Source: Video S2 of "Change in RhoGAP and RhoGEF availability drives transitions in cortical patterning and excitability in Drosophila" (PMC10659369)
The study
The authors examine how activators (RhoGEFs) and inhibitors (RhoGAPs) of the small GTPase RhoA control actomyosin behaviour at the cell cortex, in Drosophila egg chambers and early embryos. In an egg chamber, nurse cells empty their cytoplasm into the oocyte through ring canals, a process called dumping.

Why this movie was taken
To follow one RhoGEF, Ect2 (Pebble), and one RhoGAP, RhoGAP15B, in living egg chambers dissected and cultured ex vivo. Two greyscale confocal movies play one after the other, with title cards. First: Ect2::EGFP, expressed under the sqh promoter, maximum-intensity projection, 1 min per step. Second: RhoGAP15B::sfGFP, 2.5 min per step; whether it is a projection or a single section is not stated. Brighter means more tagged protein. In the paper's egg chamber images the oocyte lies to the right (posterior). Scale bar 50 µm; clock hr:min:sec, for each movie separately.

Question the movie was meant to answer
Where is each protein in the nurse cells, and does its distribution change over the course of dumping, in all cells alike or not?

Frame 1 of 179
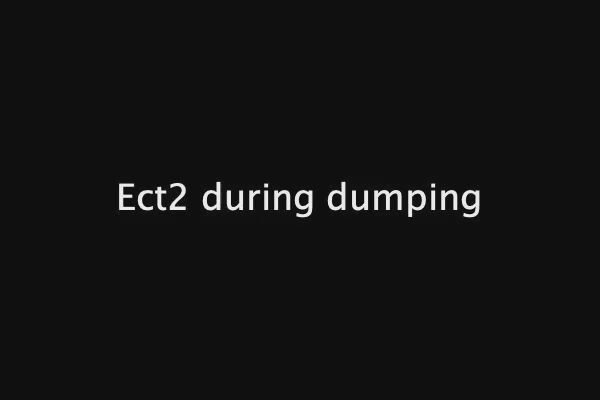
The system is the late-stage Drosophila egg chamber, a germline cyst of fifteen nurse cells and one oocyte joined by ring canals and wrapped in somatic follicle cells. The nurse cells are large and polyploid, and they make the RNA, protein and organelles that the oocyte needs. Late in oogenesis they empty into it. Other work shows that dumping begins as pressure-driven flow, with smaller cells under higher surface tension emptying into larger ones, and that actomyosin waves then deform the shrinking cells and help finish the transfer.

RhoA sets that contractility: in its GTP-bound form it activates Rho kinase, and so myosin II, and also formins that build actin. RhoGEFs such as Ect2 load RhoA with GTP, while RhoGAPs such as RhoGAP15B speed its hydrolysis. Ect2 is best known for driving the cytokinetic ring and is stored in the nucleus in many interphase cells, so a nurse cell, which no longer divides, could control it by releasing it from the nucleus to the cortex. That is a possibility to test here, not yet a finding.

This opening card only announces Ect2 during dumping; no cells are visible, so neither the protein's location nor the stage of dumping can be judged yet.

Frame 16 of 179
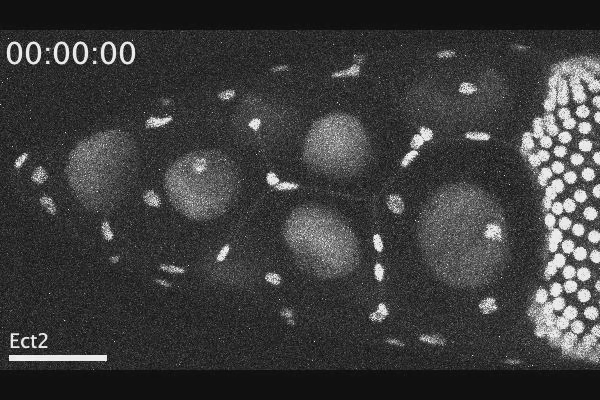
Before much dumping has occurred, the nurse cells hold most of their Ect2 in the nucleus. Each polyploid nucleus, up to about 50 µm across, stands out as a diffuse glow against darker cytoplasm, with only faint lines along some nurse cell borders. This fits the storage idea: a GEF kept in the nucleus cannot load RhoA at the cortex, so little Ect2 would be available there to drive contraction. The wide cytoplasm still around the nuclei suggests cells that are full or nearly so.

The somatic cells also carry Ect2 in their nuclei, more concentrated in a smaller volume. Scattered small nuclei belong to stretched follicle cells over and between the nurse cells; those that seem to lie inside nurse nuclei probably overlie them in the projection. The columnar follicle cells pack tightly over the oocyte. Because the sqh promoter drives the transgene, location is more informative than level, and the faint border signal could be nurse cell cortex or follicle cell.

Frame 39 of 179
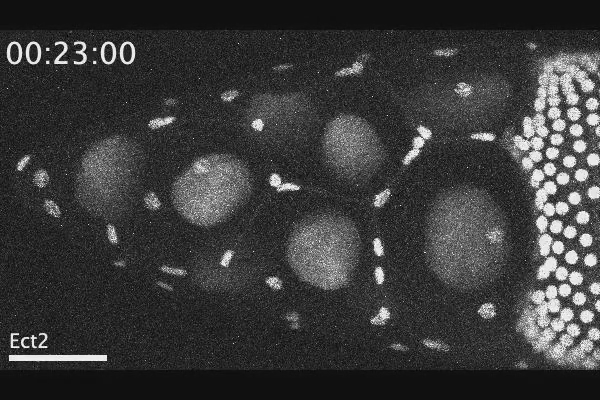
The nurse cells still keep most of their Ect2 in the nucleus after 23 minutes, with no wave or band of it gathering at the cortex; only the faint border lines persist. If nuclear release drives late contraction, it has not begun in any cell in view. The somewhat brighter look of some nuclei probably reflects movement into the imaged depth rather than new import.

The egg chamber itself is changing slowly. The front of the columnar follicle cells over the oocyte has advanced several micrometres toward the nurse cells, while stretched-cell nuclei at the anterior tip have shifted slightly posteriorly, so the nurse cell compartment has shortened a little. This fits an oocyte that is beginning to fill at its sisters' expense, though follicle cell movement or tissue drift could contribute. Several nurse nuclei also drift posteriorly, as slow cytoplasmic flow might cause, but the wide cytoplasm around them shows that no cell has emptied. Any early transfer is therefore happening without visible cortical recruitment of Ect2, as expected for a pressure-driven phase.

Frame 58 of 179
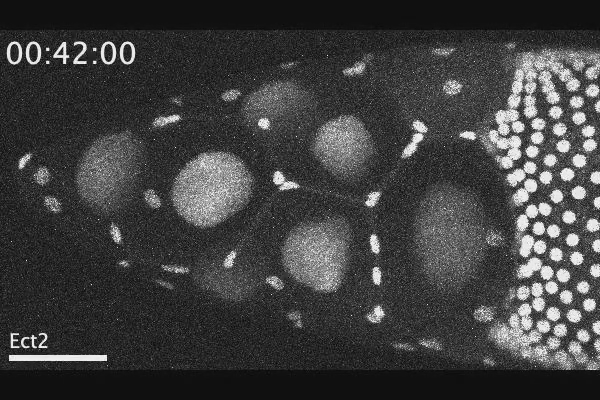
One nurse cell bordering the oocyte has now released its Ect2 from the nucleus. At 23 min this dorsal-most posterior cell had a broad nuclear glow; that outline faded between about 29 and 36 min, and by 42 min a weak, even haze fills the cell, brighter than its neighbours' cytoplasm. The nucleus leaving the imaged depth would not explain that rise, so the nuclear envelope has probably become leaky, freeing Ect2 to reach the cortex. No distinct cortical band is visible there yet. A ventral posterior cell also looks slightly hazier, less certainly.

The other nurse cells still retain Ect2 in well-bounded nuclei, so release is cell by cell rather than synchronous, and may start next to the oocyte. Transfer meanwhile continues: the columnar follicle front has advanced about 10 µm while the anterior tip barely moved. The large posterior nucleus has narrowed and dimmed, and a central one has become angular, perhaps squeezed by flow or crowding.

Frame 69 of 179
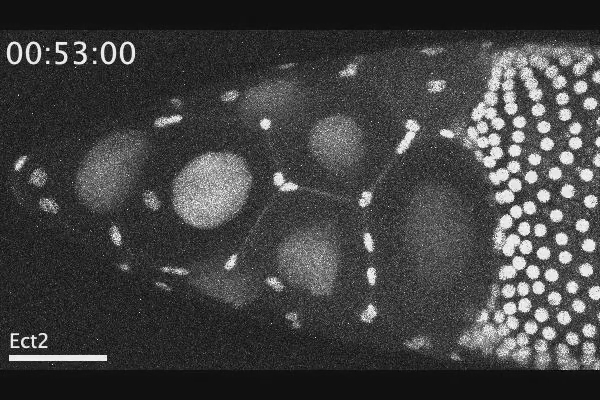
The posterior nurse cells are now giving up volume faster, while Ect2 leaks into their cytoplasm. The columnar follicle front advances roughly 10 µm in 11 min, but the row of stretched-cell nuclei along the anterior border of the large posterior cell shifts only about 3 µm. That cell has therefore shortened, as expected if its cytoplasm is passing into the oocyte.

Its nuclear Ect2 keeps fading and its outline blurs, and the two nuclei just anterior also dim. The cytoplasm of all three cells brightens at the same time, by 6–10 grey levels, while the two anterior cells' cytoplasm and the medium outside stay dark. Nuclei leaving the imaged depth would not brighten the cytoplasm, so slow leakage through the nuclear envelope is the likelier cause, beginning in the posterior and central cells almost together; some of the early rise could be light scattered from the bright nuclei, or Ect2 carried between cells through ring canals. The dorsal posterior cell's haze persists, still without a cortical band.

The central borders rise a little further above the cytoplasm beside them, but Ect2 there could belong to stretched follicle cells. So far, emptying is proceeding without visible cortical waves of Ect2.

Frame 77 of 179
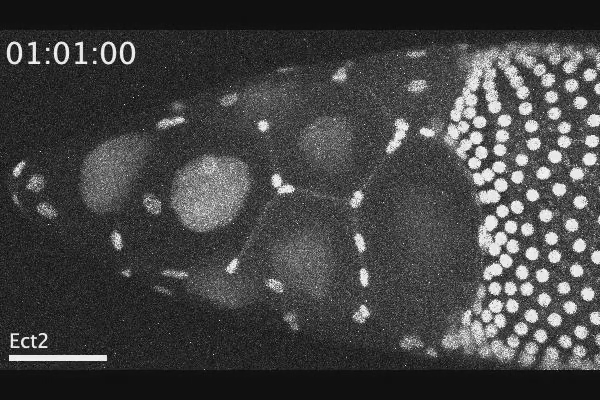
Ect2 leakage is now well advanced in the posterior and central nurse cells, as volume loss spreads anteriorly. In the large posterior cell, the nuclear glow has flattened into a haze with no readable edge, and its cytoplasm has risen almost to the level of the former nucleus. The ventral cell just anterior shows a similar change: its nuclear boundary blurs and a weak glow extends around it. Its dorsal neighbour dims but keeps an outline. The two anterior nuclei stay well bounded in dark cytoplasm, although the more posterior of them has just begun to dim, so release still looks graded from the oocyte end.

The columnar follicle front advances another 7–8 µm in 8 min. The anterior border of the posterior cell now moves about 4 µm anteriorly while the next junction forward shifts only about 1 µm, so the central cells are shortening too.

The border between the ventral central cell and its anterior neighbour now stands roughly twice as far above the cytoplasm beside it as at 23 min. Some freed Ect2 may therefore be reaching the cortex, although stretched follicle cells squeezed along the border could give the same signal. No distinct band or wave travels along it.

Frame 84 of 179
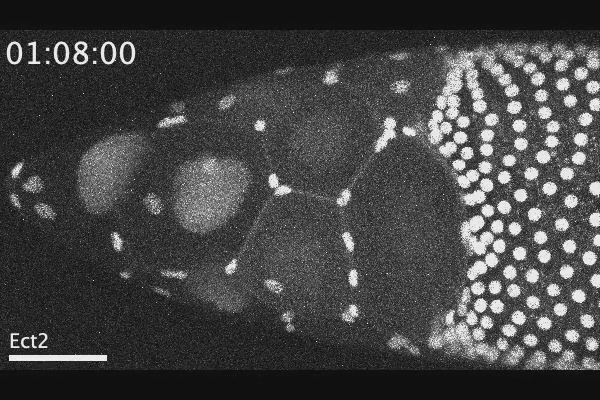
Both central nurse cells have now released most of their nuclear Ect2. The ventral cell's nuclear glow spreads and fades over about five minutes into a haze that nearly fills the cell, and its dorsal neighbour's nucleus loses its edge slightly later. Their cytoplasm is now brighter than that of the cell anterior to them, and the haze stops at the shared border. That supports a leaky nuclear envelope more strongly than a nucleus leaving the imaged depth. The foremost nucleus stays bright. The nucleus of the next cell is still bounded but keeps dimming while the cytoplasm around it rises slightly, so it has probably begun to leak as well.

The follicle front advances about 8 µm. The posterior cell's anterior border follows by about 6 µm, but the next junction moves only about 2 µm, so the central cells now account for much of the shortening. Their release therefore accompanies volume loss, without showing which causes which. The central borders stay thin but remain about twice as far above the haze beside them as before release, so some Ect2 may have reached the cortex, or the shrinking cells may be gathering follicle cell processes there. No band or wave travels along them.

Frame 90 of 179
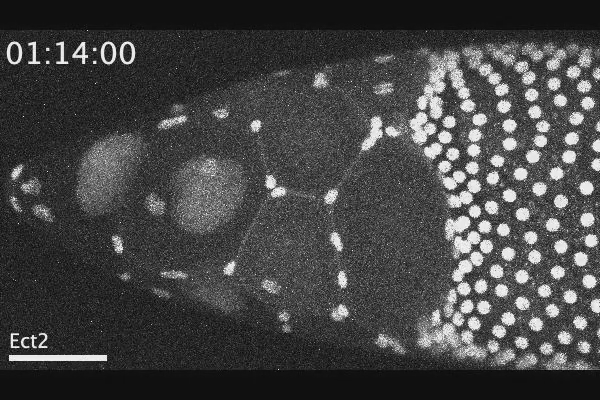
The central nurse cells now finish mixing their nuclear Ect2 into the cytoplasm: the dorsal one loses its remaining nuclear patch over about three minutes, and the ventral one's haze becomes nearly even up to its borders. Both stay brighter than the cytoplasm of the cell anterior to them, which supports release rather than loss of the protein. The foremost nucleus remains bright and bounded. The nucleus behind it still has an outline, but it has now lost roughly 40% of its peak glow and its posterior edge softens, while its cytoplasm goes on brightening slowly, so it is probably leaking gradually rather than bursting. A smaller ventral nucleus also fades, but could be leaving the imaged depth.

Transfer continues at a similar or slightly faster pace, with the follicle front advancing 7–8 µm in 6 min. The posterior cell's anterior border follows by about 6 µm and the next junction by about 2 µm, so the central cells still supply most of the shortening.

A faint arc is visible along the dorsal central cell's posterior-dorsal border. It could be early cortical Ect2 or an overlying follicle cell edge; no travelling wave is visible.

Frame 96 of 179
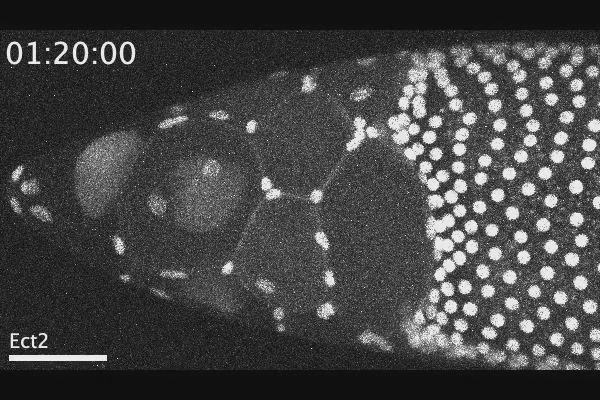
The nurse cell anterior to the central pair is now losing its nuclear Ect2 steadily. Its nucleus dims throughout these six minutes and its edge softens, while the cytoplasm around it brightens a little more, from 54 to 58 grey levels against 43 before it began to fade. The rise is small but the medium outside the chamber does not change, which favours leakage over a shift in depth. The foremost nucleus still retains its Ect2 but loses its oval shape: its posterior side flattens along the border with that neighbour. Flow toward a ring canal, or the neighbour bulging against it, could press it there; deformation does not require a broken envelope.

Transfer continues. The follicle front advances about 9–10 µm and columnar nuclei farther back move less, so the sheet is stretching anteriorly, as expected over an enlarging oocyte. The posterior cell's anterior border moves about 7 µm but the next junction only about 2 µm, so the central cells still shorten most.

The arc on the dorsal central cell persists without spreading. Released Ect2 remains largely cytoplasmic, with no travelling cortical band.

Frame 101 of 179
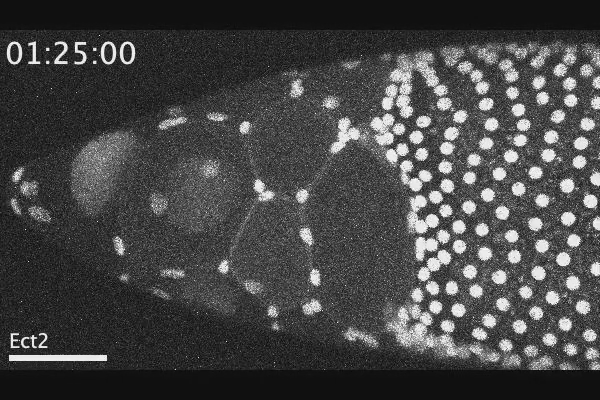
The nurse cell anterior to the central pair is now well into releasing its nuclear Ect2. Its glow dims steadily over five minutes and spreads into a broad patch with a poorly defined edge, and its cytoplasm keeps its raised level. That fits a failing nuclear envelope, though mixing is incomplete. The foremost nucleus keeps its Ect2, but its posterior side flattens further against this neighbour until it is nearly a half-moon, so strong deformation alone has not emptied it.

Transfer runs at a similar or slightly faster pace: the follicle front advances about 9 µm in 5 min and the posterior cell's anterior border 7–8 µm. The next junction forward now moves 2–4 µm. The central cells still account for much of the shortening, but the leaking anterior cell is probably starting to give up volume too.

Border lines stay thin and steady over this interval, so released Ect2 shows no cortical wave.

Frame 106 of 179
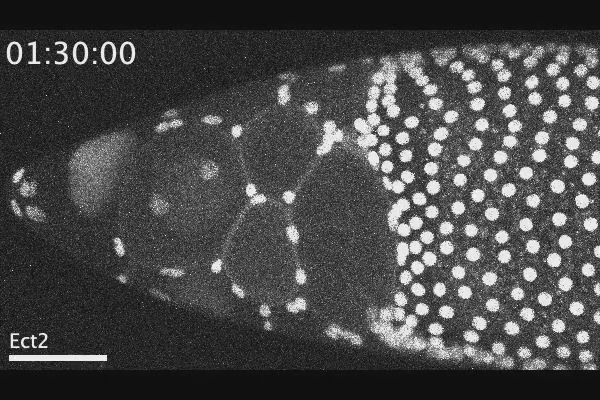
The nurse cell anterior to the central pair has now released most of its nuclear Ect2. Its remaining nuclear patch spreads and fades over five minutes into a weak haze that nearly fills the cell up to its borders. The two stretched-cell nuclei overlying it keep their position and brightness, which argues against bleaching or a change of depth and favours a leaky nuclear envelope. The smaller ventral nucleus fades into a similar haze, so it may be leaking too. The foremost nucleus keeps its Ect2 although it is now squeezed into a nearly triangular shape.

Volume loss has shifted forward as well. The follicle front advances about 9 µm and the posterior cell's anterior border about 7 µm, while the next junction moves 3–4 µm and the leaking cell's own anterior border hardly at all. That cell therefore now shortens about as much as the central cells, again pairing release with emptying without showing cause.

Border lines stay thin and steady; released Ect2 still forms no visible cortical wave.

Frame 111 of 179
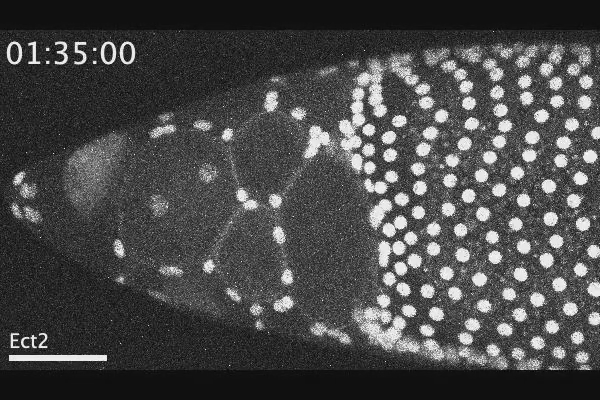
The foremost nurse cell has probably begun to lose its nuclear Ect2, so the release has nearly run the length of the visible compartment. Its nucleus dims gradually over five minutes, and its ventral and posterior edges soften, while nearby stretched-cell nuclei stay bright. Its cytoplasm has not clearly brightened, so a change in depth remains possible. This nucleus was strongly deformed for at least ten minutes before fading, so squeezing could have weakened its envelope, but evidently did not empty it at once. In the cell behind it, the last central patch disperses into an even haze, completing the mixing.

That cell now shortens most: its posterior border moves 4–5 µm anteriorly while its anterior border stays put, against only 2–3 µm of shortening in the central cells. Peak volume loss has therefore moved forward, just behind Ect2 release. The follicle front advances 8–10 µm, a steady pace. Released Ect2 still forms no travelling cortical band.

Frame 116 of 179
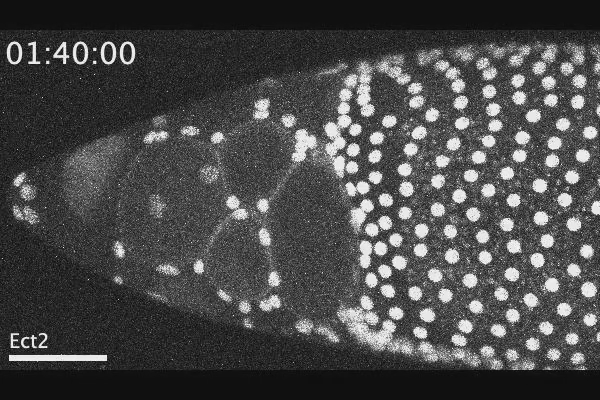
The cell just behind the foremost nurse cell is now the main visible source of shortening, while its foremost neighbour holds its length and leaks slowly. Its posterior border moves about 5 µm anteriorly in 5 min and its anterior border stays put. The central cells shorten by only about 2 µm. The follicle front keeps its pace at about 10 µm, so forward-moving volume loss still feeds steady transfer.

The central cells' borders with this emptying cell bow forward, most clearly the ventral one, which was nearly straight. A curved interface bulges toward the lower-pressure side, so the smaller central cells are probably more pressurised or tense than their larger, deflating neighbour.

The foremost nucleus dims further and its ventral edge fades, and its cytoplasm now brightens measurably after staying flat for most of the movie, so leakage there has become likely rather than a shift in depth. A nuclear patch remains. That cell's posterior border shows as a slightly brighter, more continuous thin line, perhaps cortical Ect2 or stretched follicle cell. No travelling Ect2 band appears.

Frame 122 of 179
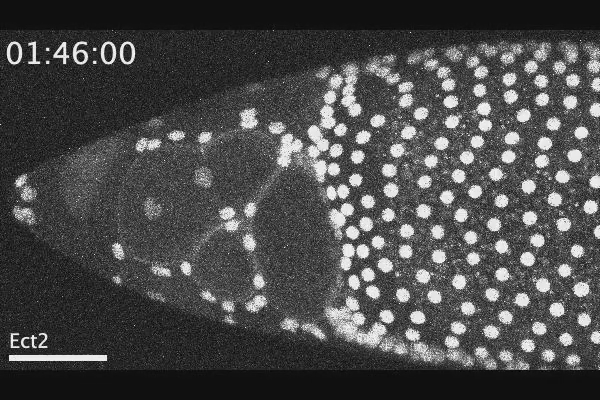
The border between the dorsal central cell and the larger cell anterior to it breaks up during these six minutes. At 1:40 a line still separates them from the dorsal follicle nuclei down to the central junction; by 1:46 most of it has gone, leaving a short stub at the dorsal side and a notch in the joint outline. The two membranes have probably opened and are retracting, which would join the cytoplasm of these nurse cells directly. A border tilting or slipping out of the imaged depth could also look like this, because no membrane marker is present.

The foremost cell meanwhile loses more of its nuclear Ect2: its compressed patch fades and its outline blurs, while its cytoplasm rises slowly and the follicle nuclei at the tip stay bright, so a leaky envelope is now very probable. Its posterior border brightens as it leaks, as cortical Ect2 or follicle cell processes could explain. That border and the anterior tip barely move, so leakage alone evidently does not bring immediate collapse.

The cell behind it still shortens on its ventral side, where its border with the ventral central cell moves about 6 µm anteriorly. The ventral central cell itself shortens only 1–2 µm and still bulges forward. The follicle front advances 9–10 µm, slightly slower than before. No travelling cortical Ect2 band is visible.

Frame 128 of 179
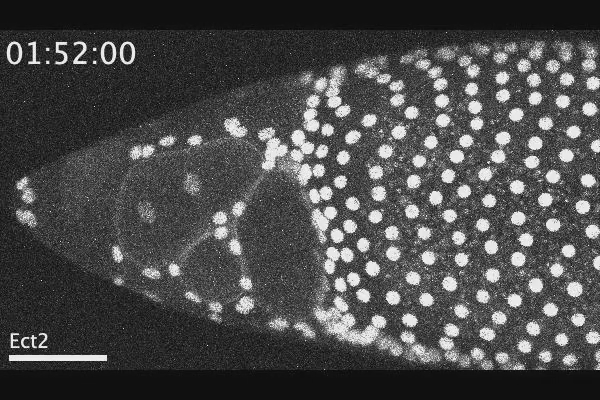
The dorsal central cell and its anterior neighbour now share one continuous outline. The remaining stub of their border shrinks away within about three minutes, the notch it left in the dorsal side smooths out, and the haze is equally bright across both territories. Smoothing of the outline is what surface tension would do once two cells have joined, so an opened membrane is more likely than a border merely leaving the imaged depth, though the latter is not excluded. Cytoplasm could then pass between them without using a ring canal.

The foremost nurse cell finishes most of its Ect2 release. Its nuclear patch dims steadily and loses its edge, leaving a weak glow that spreads much farther through the cell, while its cytoplasm rises and the follicle nuclei at the tip stay bright. Every large nucleus that was clearly visible has now probably lost its Ect2, roughly in sequence from the oocyte forward.

Emptying still lags release here: this cell's posterior border and tip hardly move. The joined compartment behind it shortens against that fixed border, its ventral side losing 6–7 µm, while the ventral central cell keeps almost the same length and the posterior cell loses only 1–2 µm. The follicle front advances 8–10 µm, so transfer is steady. Border lines remain thin, with no travelling cortical band.

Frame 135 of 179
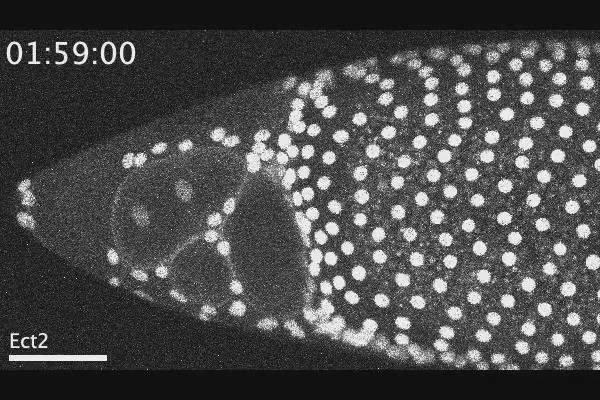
The foremost nurse cell may now begin to empty, so volume loss is perhaps reaching the anterior end behind Ect2 release. Its posterior border advances about 2 µm in 7 min while the tip barely moves, after that border had held within about 1 µm for more than half an hour. Its haze is now nearly even, so the freed Ect2 has probably finished mixing.

The compartment formed by the dorsal central cell and its anterior neighbour stays undivided. Its anterior side bulges forward as a smooth, rounded front, and its dorsal border moves inward, as expected of one tense, shrinking cell pressing on a softer neighbour. It is also still shortening on its ventral side. The ventral central cell roughly keeps its length, displaced forward rather than emptying much. The posterior cell loses about 2 µm.

The follicle front advances about 8–9 µm, slightly slower than before. The borders stay clearer than they were before release, but nuclei strung along them suggest stretched follicle cells contribute. No travelling cortical Ect2 band appears.

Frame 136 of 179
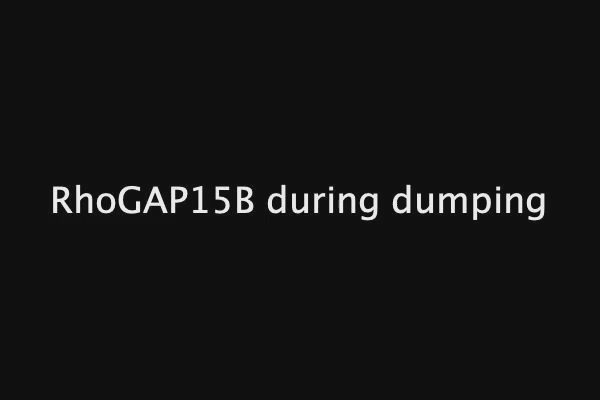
The Ect2 sequence ends before dumping is complete: several nurse cells still hold cytoplasm. Their Ect2 has gone from nuclear storage to a cytoplasmic haze, cell by cell and roughly from the oocyte end forward. The borders of releasing cells brightened above the haze as they leaked, which would fit some Ect2 reaching the cortex, but follicle cell processes could account for it. No cortical wave was resolved at one frame per minute.

The title card turns to the opposing activity. RhoGAP15B speeds GTP hydrolysis on RhoA, so it should limit how strongly and how long the cortex contracts. Cycling waves need inhibition as well as activation, and in other excitable cortices, in starfish and frog, the GAP RGA-3/4 chases behind waves of active Rho (PMC9206115). If RhoGAP15B works similarly here, it should gather at the nurse cell cortex as dumping proceeds; a steady cortical pool would instead suggest constant restraint.

No cells are visible yet, and the clock is separate, so the two proteins can be compared only by dumping stage.

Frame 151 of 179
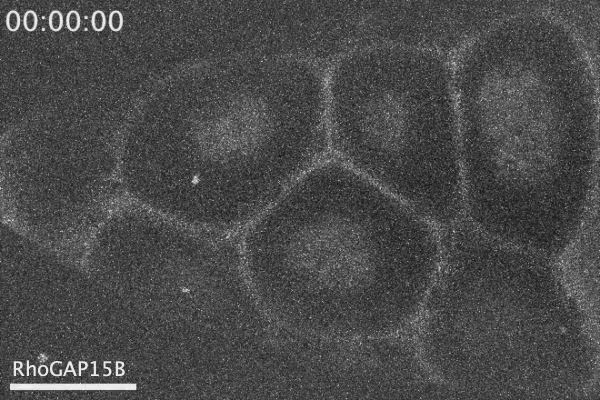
Before obvious emptying, the nurse cells already hold RhoGAP15B at their cortex, with a second, diffuse pool in the nucleus. The cells are broad and angular, up to about 80–100 µm long, with wide, dim cytoplasm around the four clear nuclei, so they look full or nearly so. Ect2 at a comparable stage was mainly nuclear with only faint borders. If both patterns hold, the resting cortex has its RhoA inhibitor in place while much of one activator is locked away, which would keep contractility low; other GEFs and GAPs could shift that balance.

The border signal is fairly continuous, with no arc or band, and its strength is broadly similar between cells. Shared borders look brighter than outer edges, as expected where two cortices lie together, though thin follicle cell processes could contribute. The weak nuclear glow may be a real pool or partly background fluorescence. One time point cannot yet show whether either pool changes with dumping.

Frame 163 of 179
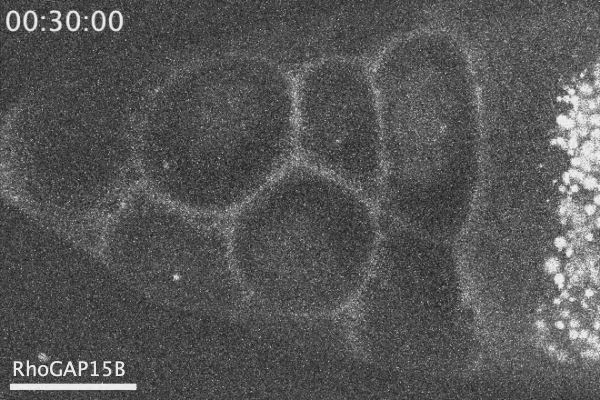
The nurse cells are now emptying quickly while RhoGAP15B stays at their cortex. Over 30 min the posterior cell shortens from about 55 to 39 µm, the small dorsal central cell from about 50 to 34 µm, and the larger cells by roughly 20 µm. The oocyte enlarges toward them at an increasing pace, and its autofluorescent yolk enters view behind a zone of yolk-free cytoplasm, where dumped material probably collects.

The large cells round up as they shrink, which suggests a tense cortex. RhoGAP15B remains a fairly continuous line, without a clear band or wave, as steady restraint would produce; pulses shorter than the 2.5 min step could be missed.

The nuclear pool is fading cell by cell. The small central cell loses its bounded nucleus by about 15–20 min. The ventral central and anterior dorsal nuclei fade more slowly and by 30 min keep only about half their contrast, while the cytoplasm around them brightens. In the posterior cell the glow holds longest, then spreads through its dorsal two-thirds. Leaky envelopes, perhaps releasing many nuclear proteins, are probable, because the cytoplasm rises as the nuclei fade. These four cells do not follow a strict order from the oocyte forward, but the ventral cell beside the oocyte shows no bounded nucleus from the start; it may have released already, or its nucleus may lie outside the imaged depth.

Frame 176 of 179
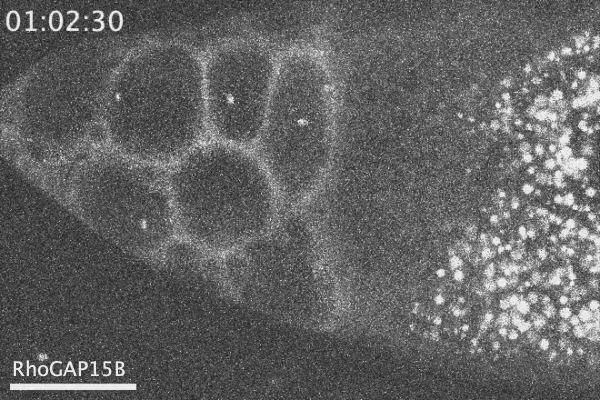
The nurse cells keep emptying while RhoGAP15B at their cortex becomes brighter and broader, in all the clear cells rather than one. Over 32 min the posterior cell narrows from about 40 to 25 µm and the other central and dorsal cells lose about a quarter to a third of their length. The nurse cell–oocyte border advances at about 2 µm/min, then slows to about 1.4 after 45 min. A shrinking cell must fold or pack its excess surface, which could concentrate cortical RhoGAP15B without new recruitment, and follicle cell processes entering between rounded cells may add to the thickening. No band or wave is resolved.

The posterior cell loses its bounded nuclear glow by about 40 min and stays hazier than its neighbours, which supports a leaky envelope there. One persistent spot in each of several nurse cells is of unknown identity.

The oocyte's yolk-free zone widens dorsally, while yolk spreads forward ventrally, so incoming cytoplasm is redistributing the oocyte's contents unevenly.

